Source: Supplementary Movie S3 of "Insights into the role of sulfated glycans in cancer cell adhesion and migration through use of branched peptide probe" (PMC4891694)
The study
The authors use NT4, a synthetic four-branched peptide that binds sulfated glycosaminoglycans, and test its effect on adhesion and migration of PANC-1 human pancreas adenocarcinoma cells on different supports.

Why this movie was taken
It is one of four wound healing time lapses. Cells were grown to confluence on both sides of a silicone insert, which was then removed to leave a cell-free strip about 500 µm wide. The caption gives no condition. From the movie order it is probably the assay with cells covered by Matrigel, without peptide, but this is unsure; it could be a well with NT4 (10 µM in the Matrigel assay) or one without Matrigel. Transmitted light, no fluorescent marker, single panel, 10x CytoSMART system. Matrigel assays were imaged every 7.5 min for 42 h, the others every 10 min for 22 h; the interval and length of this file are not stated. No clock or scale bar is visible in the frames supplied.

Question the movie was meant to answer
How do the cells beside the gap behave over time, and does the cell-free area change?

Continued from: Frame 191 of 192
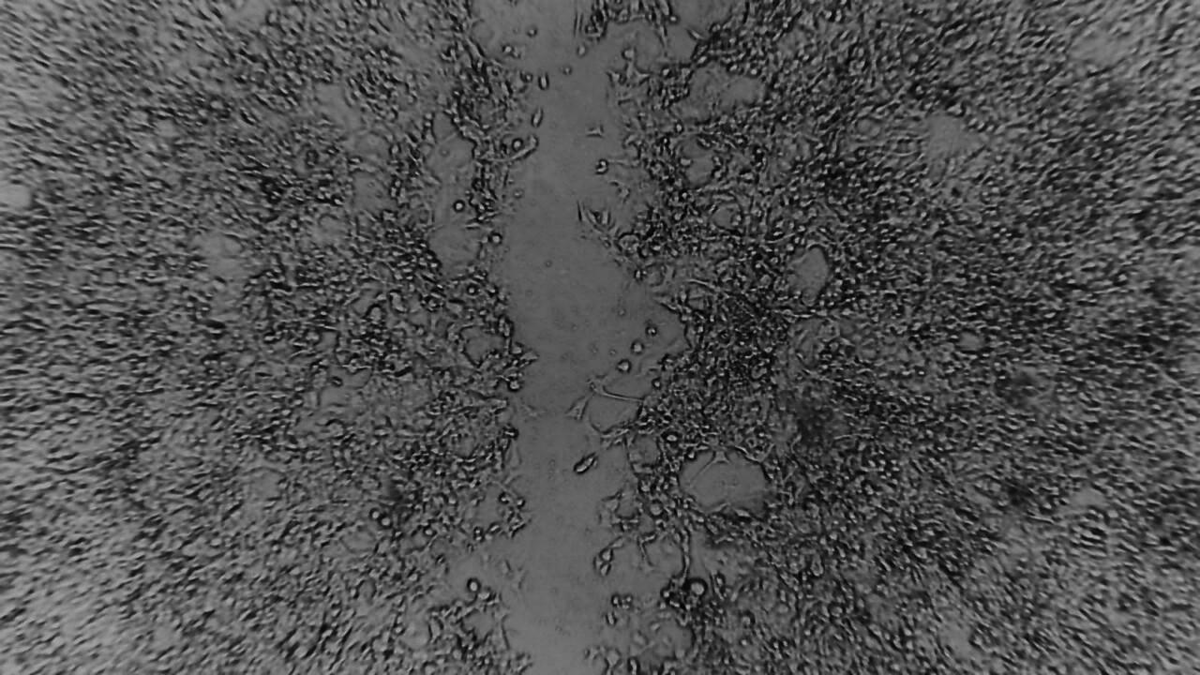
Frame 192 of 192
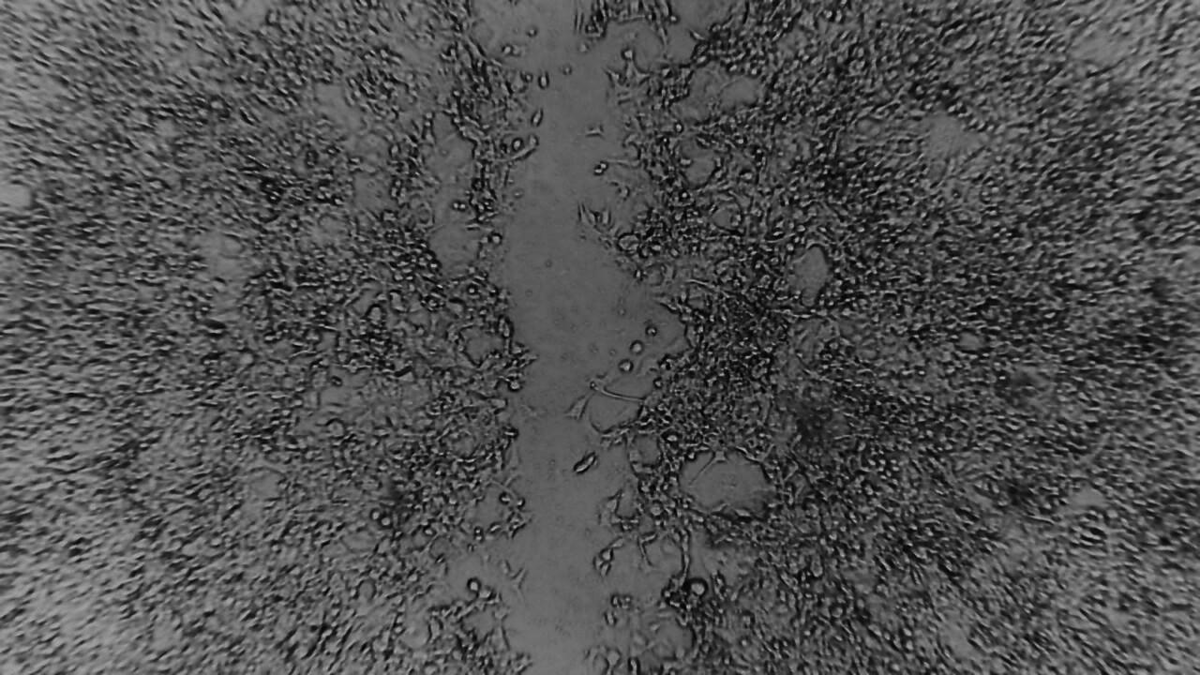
The PANC-1 sheets end the movie still in near balance: neither border visibly advances over this last interval, and the strip stays open. The detached oval cell off the lower right border neither travels nor rejoins its former followers. The tethered cell at the bay mouth keeps its straight link to the border, so the tension probably carried by that process is still being resisted by adhesions at both ends. The spindles above the bay hold their points, and the opening low in the right sheet keeps its domed rim and the thin star-shaped cell with its straight process. Small differences deep in the left sheet lie in the optically streaked zone and cannot be read as migration.

Across the series, these cells spread, polarised, divided, and left the sheet singly or in short strands. Their slow creep, too small to see from one frame to the next, closed 40 to 50 per cent of the gap. Slow closure therefore does not mean inactive cells. Matrix resistance, NT4 and weak intrinsic migration all remain possible limits, because this movie carries no label for its condition.

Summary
After the insert is removed, the PANC-1 sheets creep into the strip, probably through actin protrusion and integrin traction, while junctions and actomyosin restrain border cells. Many compact cells flatten, mostly in the first ten frames, and by frame 26 the moulded borders are ragged. Border cells elongate and round up again with little travel. A cell in the right bay divides at about frame 47 and another at its mouth at about frame 128, and single cells leave the lower lip of the bay between frames 69 and 88. Smooth-rimmed openings mark the sheets by frame 91. Pointed groups reach into the strip by frame 142; one becomes a strand by 166 and breaks soon after 170.

The gap narrows throughout, losing 40 to 50 per cent of its starting width. The first 26 frames are the fastest, at roughly a tenth of the width, and the rest is too slow for neighbouring frames to reveal. Even sampling of a 22 or 42 h assay would put the midpoint near 11 or 21 h, but the interval is unknown.

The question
Border cells spread, polarise, probe, divide and sometimes advance as small connected groups or singly, without a coherent front. The cell-free area shrinks but remains open. Relative to the start, mean width is down by about 10 per cent at frame 26, 25 at frame 67, 30 at frame 91, 40 at frame 142 and nearly 50 at the end. The exact figures depend on how the ragged edge and isolated cells are counted. Both borders contribute, and field drift is only a few per cent of the gap, so it does not explain the narrowing. The bay on the right is the exception and stays about as wide as the original strip.

The condition remains unlabelled. Among the companion movies, one nearly closes and the others stay open. The one in the same format narrows somewhat less, by about 30 to 40 per cent from a wider start. Later work from the same field reports that NT4 slows cancer cell migration on coated and uncoated supports, including Matrigel (PMC5864057). This movie closing more than its match would fit an untreated control, but one field of each, without labels, cannot establish that.

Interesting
First, cell-poor patches with smooth rims open within the sheets, and some refill (frames 91 to 192). Contraction may be competing with adhesion. In the largest, low in the right sheet, a very flat nucleated cell crosses the opening around frames 150 to 158, so a clear patch is not always bare. Membrane labelling and traction microscopy, with low-dose blebbistatin, would separate tension from thin cover.

Second, the right bay stays concave while neighbouring borders advance. A notch is already present there by frame 26, where the starting border was sparse, and its deepest point hardly moves afterwards. Edge tension could hold it back, but low local cell density or a poorly adhesive support would do the same. Laser-cutting the rim with labelled myosin should produce recoil if tension is responsible; staining deposited matrix would test the support.

Third, a strand on the lower right breaks up and leaves its tip cell in place, while a bay-mouth cell keeps a straight tether to the border. Junctions may fail before adhesions do. The separation is clear, its mechanism less so. E-cadherin and paxillin reporters at higher magnification would show which contacts fail first.

